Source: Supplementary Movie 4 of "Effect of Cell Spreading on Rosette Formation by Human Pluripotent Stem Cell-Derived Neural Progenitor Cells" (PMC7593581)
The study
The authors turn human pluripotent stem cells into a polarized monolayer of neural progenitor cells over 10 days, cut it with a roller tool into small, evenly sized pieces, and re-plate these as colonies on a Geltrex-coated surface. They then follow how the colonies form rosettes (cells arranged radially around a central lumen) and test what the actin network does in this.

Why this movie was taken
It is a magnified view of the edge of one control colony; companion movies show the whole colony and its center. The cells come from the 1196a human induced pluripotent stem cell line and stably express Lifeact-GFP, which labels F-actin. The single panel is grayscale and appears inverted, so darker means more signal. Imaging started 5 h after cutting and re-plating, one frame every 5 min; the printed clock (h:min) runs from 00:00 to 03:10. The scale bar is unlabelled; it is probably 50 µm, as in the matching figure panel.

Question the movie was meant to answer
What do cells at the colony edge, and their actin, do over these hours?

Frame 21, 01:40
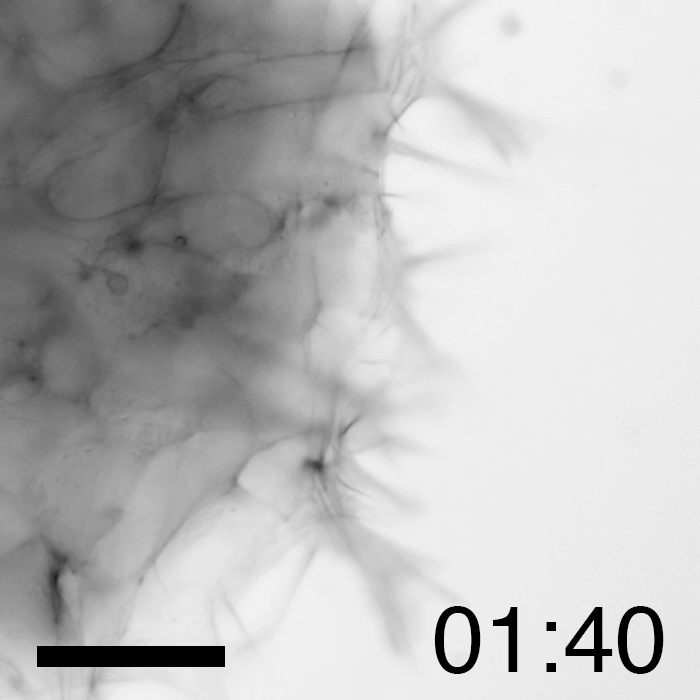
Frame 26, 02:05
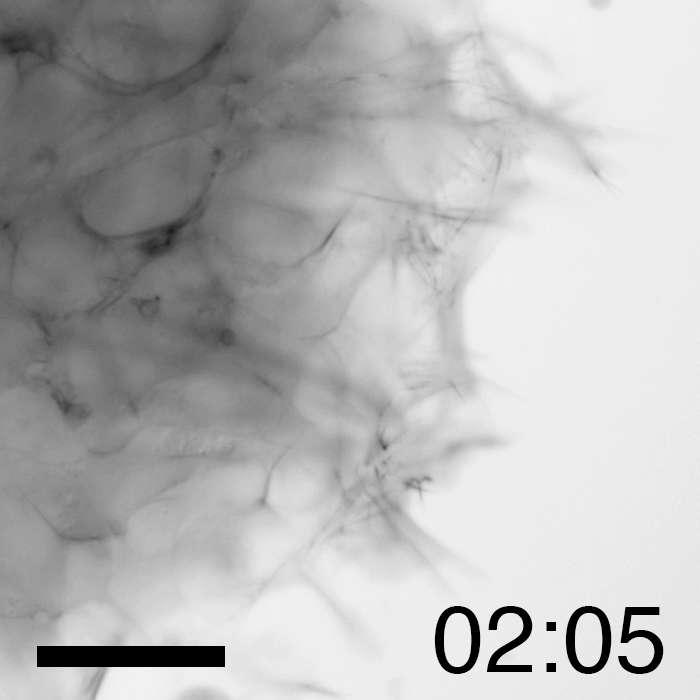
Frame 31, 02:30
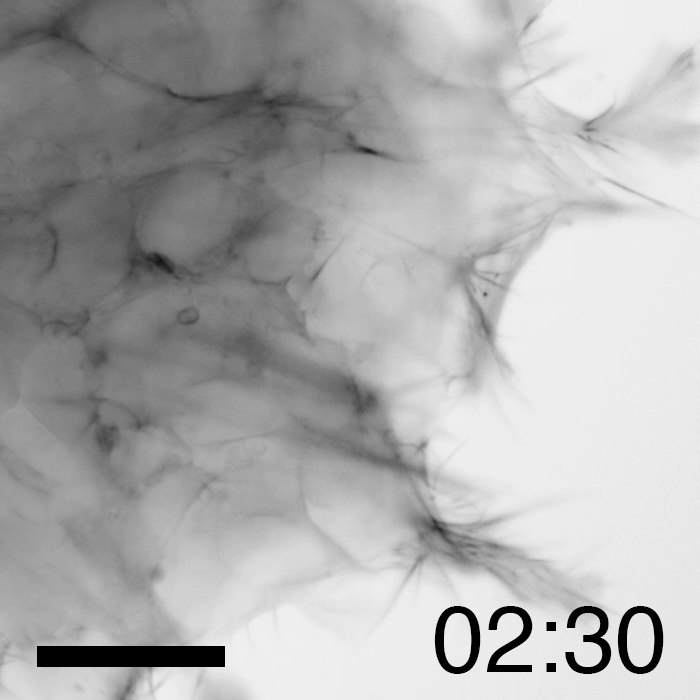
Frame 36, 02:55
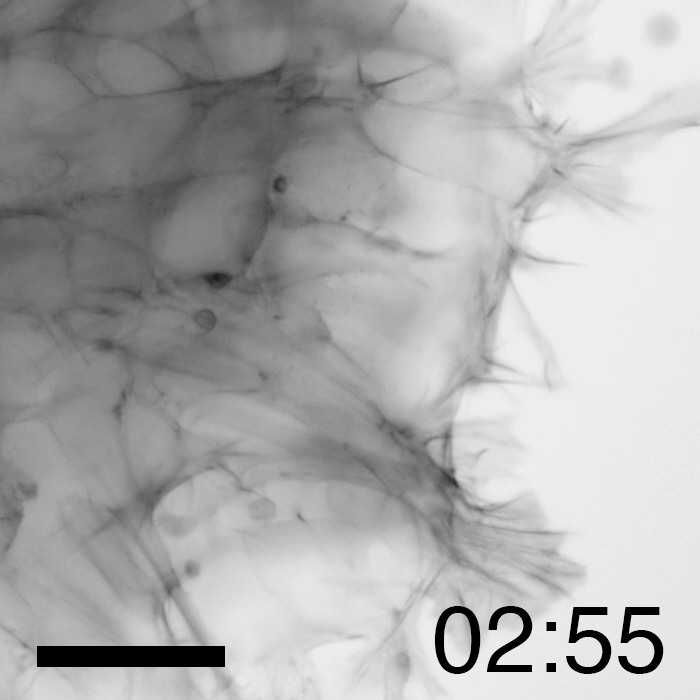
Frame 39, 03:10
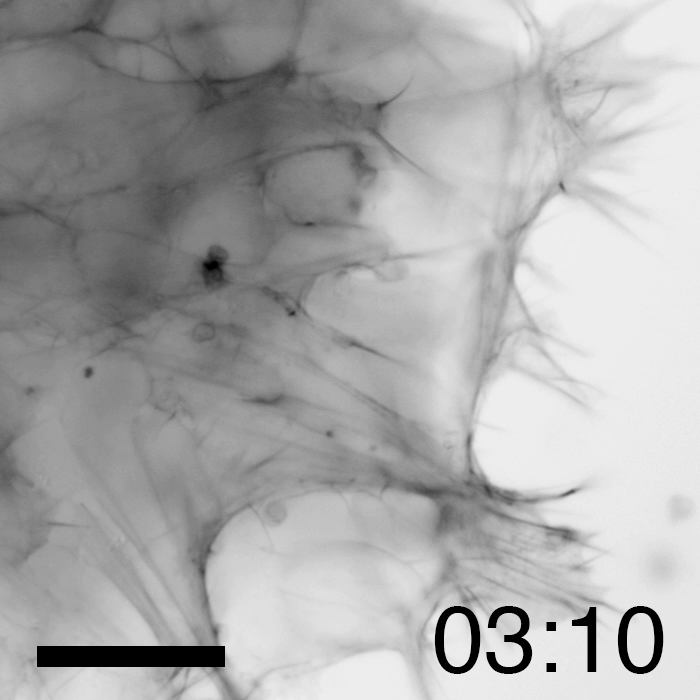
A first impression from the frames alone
Interior cells flow outward for about an hour, then nearly stop once long bundles converge on the corner. The trackable round body moves outward by roughly 20-23 µm between 01:35 and 02:40 (if the bar is 50 µm), then hardly moves outward between 02:40 and 03:10. The stop coincides with the fan collapsing to its densest focus and with the bundles behind it becoming long and convergent. The notes give interval displacements but do not describe this change from flow to standstill. One guess is that the bundles first transmit pull inward and then balance against resistance from the interior, so the corner stops towing. Another is that the corner lost traction when its fan collapsed. Either would tie actin architecture to collective flow. It rests on one main landmark and one colony.

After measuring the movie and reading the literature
Interior patch stalls; actin bundles not shown responsible
In one spreading colony of human neural progenitors, a patch of interior cells moved outward for about an hour and then almost stopped, but tissue beside it, including that carrying the converging actin bundles, was not shown to stop, so the movie does not support the bundles as the cause.

What could not be tested comes first: there is one colony, no force, adhesion or depth measurement, and no bundle cutting. The cause of the stop is therefore open.

The stop itself is real and local. A small F-actin-ringed round body behind the lower corner moved 24.1 µm between 01:35 and 02:40 (22 µm/h), then 3.3 µm in the last 30 min (6.7 µm/h), changing at 02:35-02:45. Eleven landmarks tracked both ways, five of them on or beside the body, fell from a median 22 to 6.5 µm/h. The 50 µm bar is confirmed.

The stop is not shared by all the interior. Two of four patches slowed: around the body (24.5 to 9.3 µm/h) and the upper interior (26.3 to 6.0). The lower-left patch (26.8 to 20.6) and the zone carrying the converging bundles (7.6 to 20.3) did not show a clear slowdown; their 95% intervals include zero. Across the colony, one of twelve sectors fell by more than half at this time, five sped up, and total area kept growing at about 23,000 µm2/h.

Neither of the first reader's mechanisms is supported. The lost-grip idea has good timing: the fan collapses at 02:40 and the corner then lies further inward. But the fan is broad again by 02:45-02:55 while the body remains still, and the flank above had already stepped down at frames 29-30. The bundle-balance idea needs alignment to precede the stop and bundle-bearing tissue to stop; alignment rises mostly afterwards and that tissue was not shown to slow. Over twelve sectors, alignment and speed are unrelated (Spearman 0.04), though that test is too coarse to exclude a cell-scale brake.

The favoured reading, about 60%, is uneven, intermittent flow: ten separate slowdowns of similar size occur in nine of twelve sectors over the movie. I also tested whether arrest travels around the flank. The order looks neat (rho 0.94) but shuffled sectors match it in 10.6% of trials, so it is not established.

The paper reports continuous spreading and edge protrusion and retraction, plots area, and shows this edge for its first 20 min. Figure 3 and Supplementary Figs. 4 and 6 show other experiments. Changing outward speeds behind advancing fronts are known in epithelial sheets (PMC5990758) and protrusion-retraction in spreading aggregates (PMC11285874). What remains new is only this setting.

An early drift estimate followed the printed scale bar; its numbers were dropped.

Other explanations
1. Corner lost traction when its fan collapsed (about 20%). For: frame 33 narrow dark fan, then the corner lies further inward, within one frame of the body's stop. Against: fan broad again by frames 34-36 while the body stays still; bundle zone nearest the corner not shown to slow; flank sectors 300 and 330 step down at frames 29-30, earlier. Untested: adhesion and traction.

2. Bundles balance pull against interior resistance (about 8%). For: long convergent bundles present at and after the stop; alignment behind the corner 0.24-0.36 in frames 30-33, 0.34-0.62 in frames 33-39 (values independent of drift). Against: alignment rises mostly after the stop; bundle zone continues; alignment and speed changes have a weak positive, not negative, relation (0.22, p = 0.09). This sector test is coarse and cannot exclude a cell-scale brake.

3. Layer sliding (about 9%): the body may lie in another layer than the basal bundles in this widefield view. For: bundles pass across it. Against: nearby cell outlines slow too. Untested without depth.

4. Drift, focus or timing artefact (about 3%): adjoining patches differ in the same frames; main movie interval is constant. Video 3's last interval is 10 min and was halved; leaving it out gives body 9.8, upper 7.4, bundles 15.8, lower left 19.3.

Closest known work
Nearest: PMC5990758 (opened in passages): velocity waves propagating backward through migrating epithelial monolayers, explained by advancing cells pulling on followers; frequency depends on density, lamellipodia inhibition damps them. It also describes radial displacement modes in confined circular islands from earlier work. Same: outward speed behind a front rises and falls in time and place. Differs: long strips, repeated waves with N of several strips; here one local stop in one neural progenitor colony.

PMC11285874 (opened in passages): spreading aggregates with repeated edge protrusion and retraction, outward wave when unconfined, inward flow when confined, about 15 µm/h. Differs: micropatterned; no local standstill behind an actin focus.

PMC6110746 (opened in passages): follower-leader forces act over a limited length; induced protrusions retract after about 60 min. Differs: stress maps at epithelial margins.

PMC10448396 (abstract only): review of collective behaviour in rosette formation.

Left as new: only the cell type and setting of one slowdown, not a mechanism.

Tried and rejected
Travelling arrest around the flank: chance ordering p = 0.106, not established. Drift correction in checks followed the scale bar; discarded. Automatic corner-focus detection caught the printed clock in most frames; fan judged by eye. First body track seeded about 20 px off, redone. Body track before frame 18 not used. Colony-wide stop rejected: area growth steady, and 5 of 12 sectors sped up across 02:40 (90, 150, 180, 210, 240 deg). 'All interior landmarks stop' not supported: 2 of 4 patches. My earlier wording that the bundle zone sped up is narrowed: the interval includes zero, so only 'not shown to slow'.

